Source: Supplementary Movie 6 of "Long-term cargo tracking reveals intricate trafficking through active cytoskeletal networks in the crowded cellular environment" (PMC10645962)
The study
The authors use label-free interferometric scattering (iSCAT) microscopy on living COS-7 cells (monkey kidney fibroblast line) to locate many unlabelled cargos in directional motion at once and follow the traffic over time.

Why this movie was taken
It is the untreated half of a drug test. It shows a cell before 2 µM nocodazole, which blocks microtubule polymerization; Movie 7 is the recording after the drug. The single panel is not a direct image of the cell but a computed cargo-localization density map: each pixel's colour gives how many times moving cargos were located there, from dark blue (few or none) to red (many). Cargos that stay still are largely cancelled out by the processing. Raw images were taken at 50 Hz; the printed clock runs from 0 to 20 min over 21 frames, so about 1 min per frame. Each map sums many raw frames; the window for this movie is not stated (180 s in a similar movie). The scale bar length is not stated.

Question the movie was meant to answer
Without the drug, where is moving cargo detected in the cell, and how does that pattern behave over 20 min?

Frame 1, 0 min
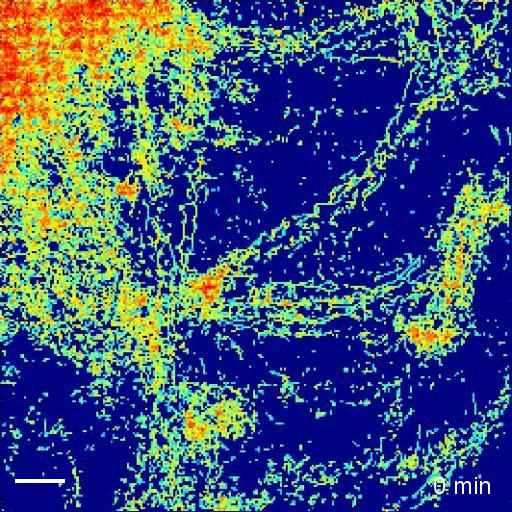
A COS-7 cell moves vesicles, endosomes, lysosomes and mitochondria through its cytoplasm with motor proteins. In mammalian cells generally, kinesins carry most long-range cargo toward the periphery and dynein carries it back toward the cell centre, both along microtubules. Here unlabelled cargos are detected by scattered light, so the map counts where moving material passed without showing its identity, its direction or the microtubules themselves. This recording is the untreated baseline: if the routes depend on microtubules, nocodazole should later disrupt them.

At the start, traffic is active and very uneven. Counts peak across one broad region, probably the thick, organelle-crowded cytoplasm near the nucleus, and thin out into a mesh around it. From there cargos follow narrow, partly parallel lines, bundled into long corridors that cross otherwise almost empty areas; repeated passage along a few shared filaments would produce this, most likely microtubules. Several corridors converge on a compact hotspot, which could be a filament crossing where cargos slow or switch tracks, or a cluster of jittering organelles. A dense, curved band far from the main mass may be another organelle-rich zone or a moving cell margin. The empty areas may be cytoplasm without detected traffic or lie outside the cell; this map cannot distinguish them.

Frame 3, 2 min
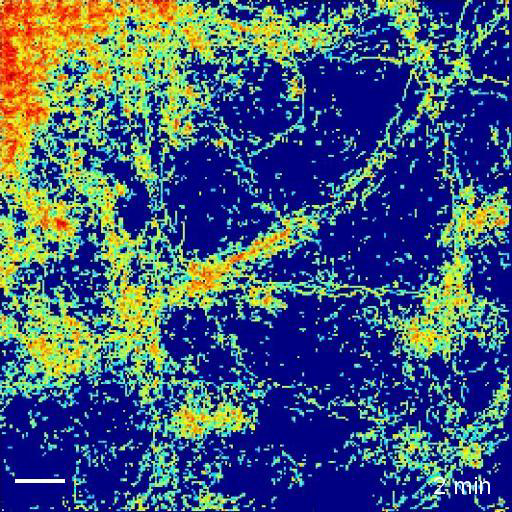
The cell keeps its main transport routes but redistributes traffic among them within two minutes. Cargos still use the long diagonal corridor, and dense counts now reach from the compact hotspot well along it, building stepwise over the interval. Heavier traffic, queued cargos or a long organelle such as a mitochondrion shifting along the track could each cause this; counts alone give neither direction nor speed. Meanwhile, the parallel lines in the lower corridor have dwindled mostly to one, so fewer of its paths carried detected cargo, though their filaments may remain.

Cargos also open new routes. A curved path crosses a previously almost empty area, suggesting cytoplasm inside the cell with little earlier traffic; a thin strand runs from dense cytoplasm to the diagonal corridor; and another joins the corridor's far junction to the outer band. The crowded mesh opens into clusters and gaps, probably as organelles rearrange. Isolated marks in this recording mostly last three maps, so each map appears to sum about 3 min and neighbours share about two-thirds of their data. Even so, traffic shifts without any drug.

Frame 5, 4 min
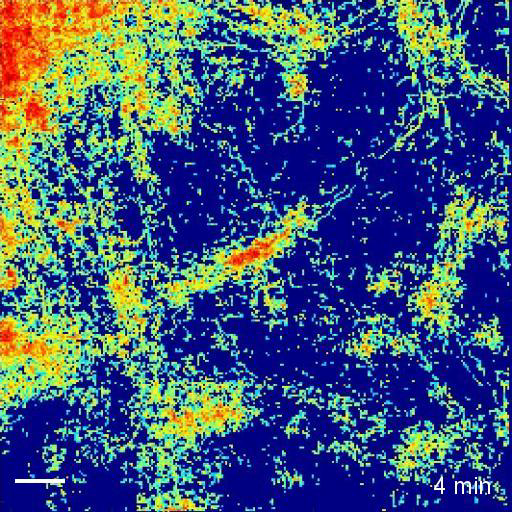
The cell's long-range traffic becomes patchier: cargos stop filling several corridors while counts concentrate in compact zones. The far half of the diagonal corridor drops to a single curved trace by 3 min, then to short, separate streaks with a gap between them. As the hotspot at its inner end fades, the central stretch, about one scale bar farther out, becomes the new peak. A cluster of cargos or organelles moving outward would fit, but so would one group dispersing as another collects. A filament crossing could still exist at the old site, now with less traffic.

The lower corridor's last line survives to 3 min and is gone by 4 min, when two patches of dense counts lie near its far end. Cargos may be stalling or shuttling locally there, or organelles may be wobbling in place. Most of the recent curved path also disappears, leaving a cluster at its start, as a brief passage leaving the summing window would. The strand from the far junction to the outer band fades too, while the thin strand from dense cytoplasm to the diagonal persists.

Without nocodazole, a route empty for about one 3 min window therefore need not mean lost microtubules; cargo supply, motor engagement or filament turnover could each silence it.

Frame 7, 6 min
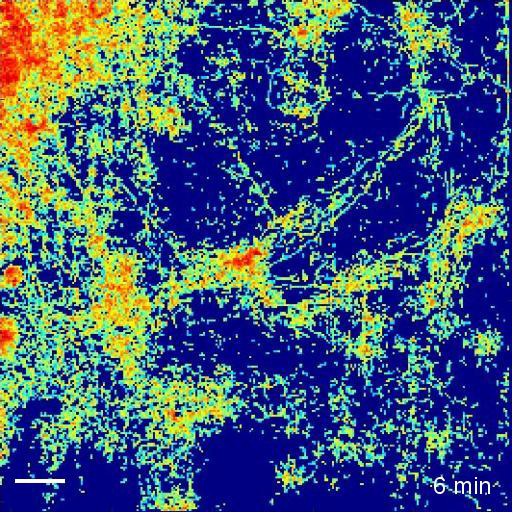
The cell reopens its outer diagonal route, which favours a lull in cargo supply or motor engagement over lost filaments as the reason it fell silent. By 5 min cargos trace one nearly continuous curve across the former gap, and by 6 min several parallel lines follow the same course, spreading where they meet a distant junction. The main line runs within about a fifth of a scale bar of the earlier one; reuse of so similar a course suggests a surviving bundle, probably of microtubules, though regrowth along remaining filaments is possible. The thin side strand from dense cytoplasm likewise drops out at 5 min and returns on its old course at 6.

Cargos also build a second corridor from the central dense stretch toward the curved outer band. It is patchy at 5 min, then nearly continuous, so the central stretch now looks like a branch point; some exactly horizontal lines at its inner end follow the map's fixed grid and may not be tracks. Meanwhile the stretch's highest counts contract inward.

Beside the main mass, one dense zone thins to a mesh while a neighbouring band strengthens and an empty pocket partly fills, probably as organelles redistribute. Two compact spots persist there, perhaps organelles wobbling in place.

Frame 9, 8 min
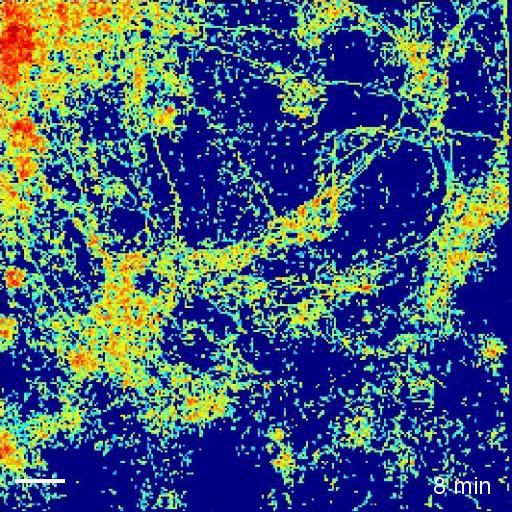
The cell shifts its traffic outward along the diagonal route and opens or reopens links at the far end. The central peak fades at 7 min while counts build farther out, and by 8 min the outer stretch is the densest. A group of cargos or a long organelle moving outward, perhaps by kinesin, would fit, but counts cannot prove the same material moved.

At 7 min, cargos trace a thin line that turns sharply off this corridor and arches past the distant junction. By 8 min, curved strands again join that junction to the outer band, a link that carried cargo at 1 to 3 min and then faded; the band's counts thicken. Such narrow, bent paths suggest cargos following individual, flexible microtubules and perhaps switching at crossings. Another thin path now runs from a dense patch by the main mass to the diagonal's inner end, and the older side strand still reaches the corridor farther out. The second corridor becomes patchy near its inner end.

Nearer the main mass, the dense zone broadens as neighbouring mesh empties, probably through local organelle rearrangement. The two compact spots stay in place, supporting confined motion there.

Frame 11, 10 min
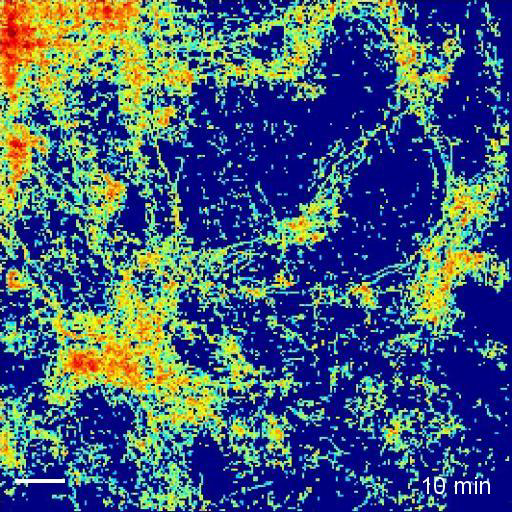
The cell draws its traffic back from long routes into local zones. On the diagonal route, the inner stretch thins to fine lines by 9 min, while the outer stretch stays dense until 10 min, when it shrinks to a compact patch and a few sparse outer lines. The arch near the distant junction lasts just the three maps from 7 to 9 min, as one brief passage leaving the summing window would, and the other thin links there also vanish by 10 min. The side strand from dense cytoplasm fades too. The curved strands to the outer band persist, and two fine parallel lines mark the second corridor's outer end, so long-range transport continues.

Beside the main mass, cargos or organelles concentrate: one patch intensifies by 9 min and broadens by 10, as the zone's upper part thins. One of the compact spots fades; the other stays put and becomes ring-like, perhaps a large organelle whose moving edge scatters most. Counts also return to areas below that had emptied by 8 min, so these are probably cytoplasm too.

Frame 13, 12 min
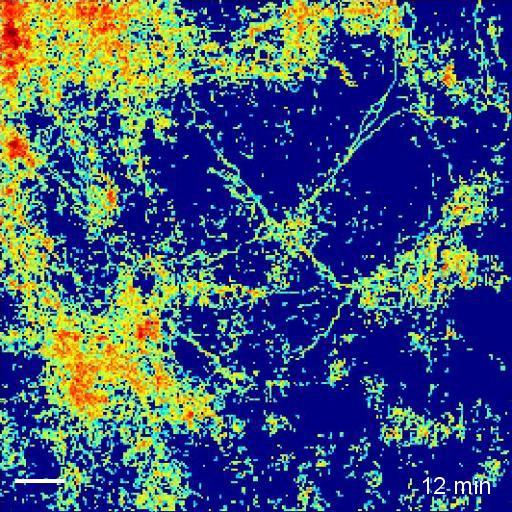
The cell reconnects its scattered traffic zones through a branching hub. The compact patch on the diagonal route spreads out and weakens by 11 min, while cargos again trace the side strand toward the upper dense cytoplasm, close to the course used at 2 to 4 and 6 to 8 min, and open another line toward the outer band. By 12 min both are nearly continuous, and two fine lines that fork outward restore long-range traffic on the far side. They run straighter than the earlier diagonal, offset by about half a scale bar, so cargos are probably using different filaments there. Four arms meeting where counts had piled up strengthen the idea of a branch point, probably crossing microtubules where cargos can pause or switch, though no individual transfer is resolved. Meanwhile the strands from the distant junction to the outer band fade, and a curved side path sharpens from the new arm's outer end.

Beside the main mass, the dense zone fills the empty pocket below it by 11 min and a new compact peak strengthens, probably as organelles rearrange. The ring-like spot opens into a crescent, then is lost among spreading counts, so its motion was not confined indefinitely.

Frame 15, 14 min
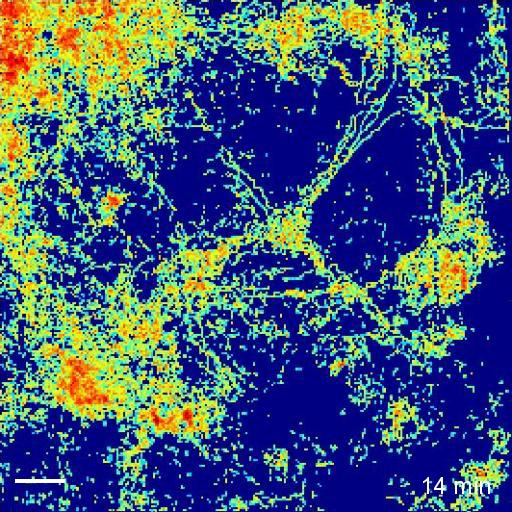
The cell loads more traffic onto its branching hub and extends the network around it. Counts at the hub intensify by 13 min, while the straighter outward route gains lines, fanning by 14 min into several strands that converge at the hub, as would a microtubule bundle splaying toward the distant junction. Cargos also retrace the link from that junction to the outer band, first as one arc, then as a few roughly parallel lines. This recovery after fading again suggests that quiet tracks can survive.

The arm toward the outer band continues into a new branch passing below it, and fine lines reach this second node from a dense patch that has built up near the diagonal's inner end. The hub's link to that patch thickens, whereas the arm toward the upper cytoplasm breaks and the curved side path vanishes.

Beside the main mass, the broad dense zone thins centrally and counts concentrate in separate peaks along its lower side as the area below empties, probably through organelle clustering; local retraction remains possible.

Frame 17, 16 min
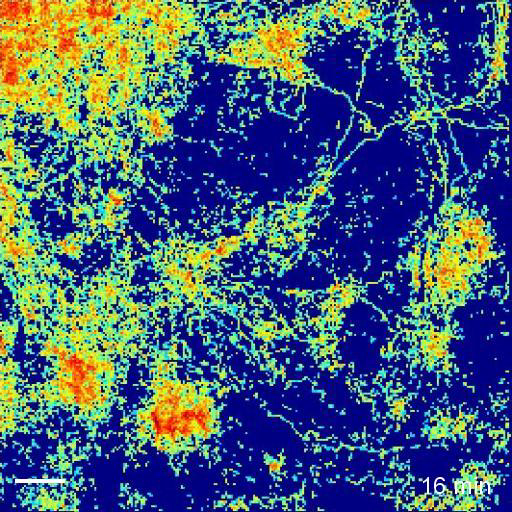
The cell dissolves its branching hub and shifts the meeting of routes outward. The hub stays compact to 15 min, then by 16 min its counts stretch along the diagonal route, while the arms toward the upper cytoplasm and the second node disappear. Release of gathered cargos or organelles along the track would fit. The four-armed hub was therefore a temporary traffic pattern, although crossing filaments may remain.

Farther out, the diagonal strands thin to two lines. One reaches the distant junction by 15 min, where paths now radiate in several directions; the other, at 16 min, meets a new path that leaves the upper dense cytoplasm well outward of the lost arm, probably where microtubules cross. The strands from the junction to the outer band persist, but the band loses its link to the second node.

The dense patch near the diagonal's inner end sends out a fan of fine paths, and cargos trace a thin curve through a formerly empty area. Beside the main mass, one lower peak grows into a dense, rounded cluster as a gap opens toward its neighbour, supporting local organelle clustering.

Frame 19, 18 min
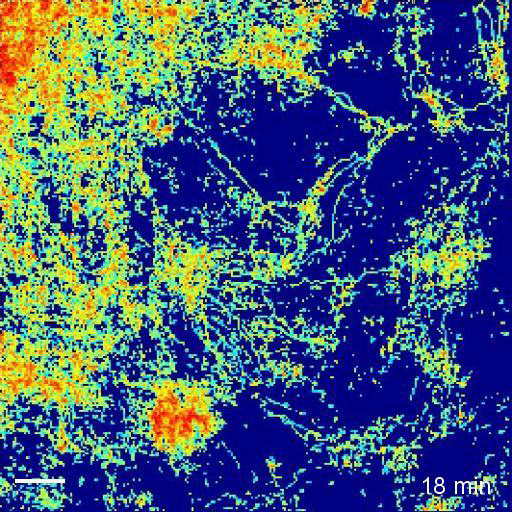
The cell consolidates traffic on the outward route between the upper dense cytoplasm and the diagonal corridor while its outermost links fall quiet. By 17 min cargos trace several close lines on that route, suggesting a shared microtubule bundle, and its former side branch is gone. The distant junction stays connected until 17 min, then by 18 min shrinks to a separate patch as its strands to the outer band vanish; the band also thins, so less cargo is probably moving there.

Meanwhile, the diagonal route's dense inner stretch thins, and by 18 min paired straight lines from beside the main mass meet its middle, where counts build. They retrace the former hub's upper arm, silent at 16 and 17 min: one lies on a line used at 11 to 14 min, the other beside it. Cargos have thus returned to this strand after a pause longer than one summing window could bridge, which suggests its filaments survived. A fine line again links the dense patch near the diagonal's inner end to the outer band. The thin curve below doubles, indicating repeated use rather than one passage.

Beside the main mass, one dense peak spreads sideways while the rounded cluster persists, so organelle clustering is locally reversible.

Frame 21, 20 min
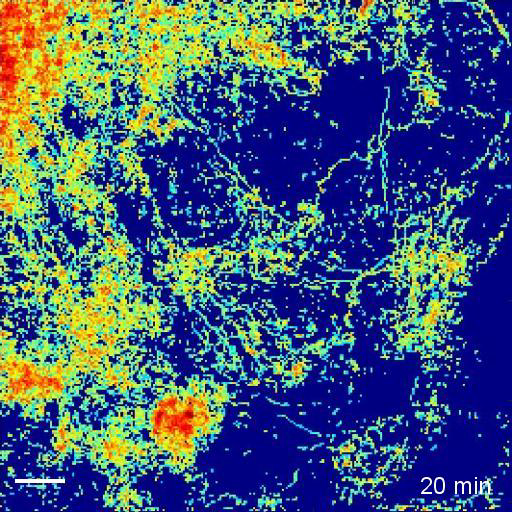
The cell drops its recently consolidated route and sends cargo along new paths. The lines from the upper dense cytoplasm to the diagonal corridor narrow by 19 min and are gone at 20, so even repeated use did not make that route lasting. The corridor's outer half thins to one winding trace, while a new, nearly straight line crosses its end, probably a few cargos following a single microtubule.

Cargo counts remain on the paired lines from beside the main mass, where the hub's upper arm once ran; the summing window can carry marks this long, so fresh passages are not certain. Near the outer band, the second node's link strengthens by 19 min and persists as a fork, while the band's lower tail fades by 20.

Beside the main mass, the rounded cluster stays dense and counts fill the space beside it as mesh farther in opens, probably as organelles redistribute. Over 20 min, untreated traffic stays active on narrow, recurring but changing routes: the baseline for nocodazole, against which one silent track would mean little.

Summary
The COS-7 cell moves vesicles and organelles with motor proteins; in mammalian cells, kinesin and dynein do this over long distances along microtubules. The map counts detected motion without showing cargo identity, direction or filaments.

Throughout, counts stayed highest in the crowded cytoplasm, probably near the nucleus, while cargos farther out followed narrow corridors through sparse areas. Between 37 and 41% of the field carried counts in every map, so traffic moved around without running down. At 0 min, several corridors met at a compact hotspot. By 4 min the peak lay farther out and the outer diagonal route had broken into streaks; by 6 min cargos filled it again and a second corridor reached the outer band. Traffic shifted outward by 8 min, then drew back into local zones by 10 min. A four-armed hub formed by 12 min, intensified by 13 and dissolved by 16, when routes met farther out. By 20 min the outer diagonal route was one winding trace crossed by a straight line, while a rounded, probably organelle-rich, cluster stayed dense beside the main mass. Motor engagement, cargo supply and filament turnover could all contribute.

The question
Without the drug, moving cargo is detected mainly in the crowded cytoplasm, the outer band and local clusters, with narrow, often shared corridors linking them. The broad zones last 20 min, but individual routes fade, return or are replaced within minutes: the diagonal route is strong at 0 min, broken at 4, refilled at 6, reduced at 10, replaced by a straighter course at 12 and winding at 20. The movie answers the question clearly for location and changing pattern, but only partly for mechanism, because it does not show that the tracks are microtubules. In the companion recording after nocodazole, oblique thin lines are roughly half as extensive and compact clusters about twice as many, which fits microtubule-dependent corridors, though the field may not match. Each map appears to sum about 3 min, so changes faster than that are blurred, and a line lasting three maps may be one brief passage.

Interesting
1. The cell returns to the same narrow routes after quiet spells. A side strand from dense cytoplasm to the diagonal carries cargo at 2 to 4, 6 to 8, 11 to 15 and 18 to 20 min, always within about half a scale bar; the diagonal itself is reused at 5 to 7 min, but from 12 min cargos take a shifted course. Tracks may outlast their traffic: in COS cells, kinesin-1 moves preferentially on a stable subset of microtubules (PMC2749942). I am confident of reuse, less of the cause. Simultaneous iSCAT and labelled-tubulin imaging would show whether filaments persist through silence.

2. Cargos gather at temporary branch points, most clearly the 12 to 15 min hub, which formed where the side strand had met the diagonal since 2 min. Endolysosomes can pause or switch at microtubule crossings, but in one study pauses averaged about 6 s (PMC5482975), so a hub lasting minutes would need many cargos or a cluster of jittering organelles. Confidence is low to moderate; single-cargo trajectories over labelled microtubules would separate these.

3. A site beside the main mass holds raised counts in every map and condenses into a rounded cluster by 16 min, still dense at 20. Lysosomes or mitochondria may be collecting there. Similar rounded clusters are common in the nocodazole recording, so local jitter without long-range delivery could also maintain one. I am confident of the persistent counts, but not of the organelle. Lysosome and mitochondrial markers would identify it, and dynein inhibition would test whether transport gathers it.

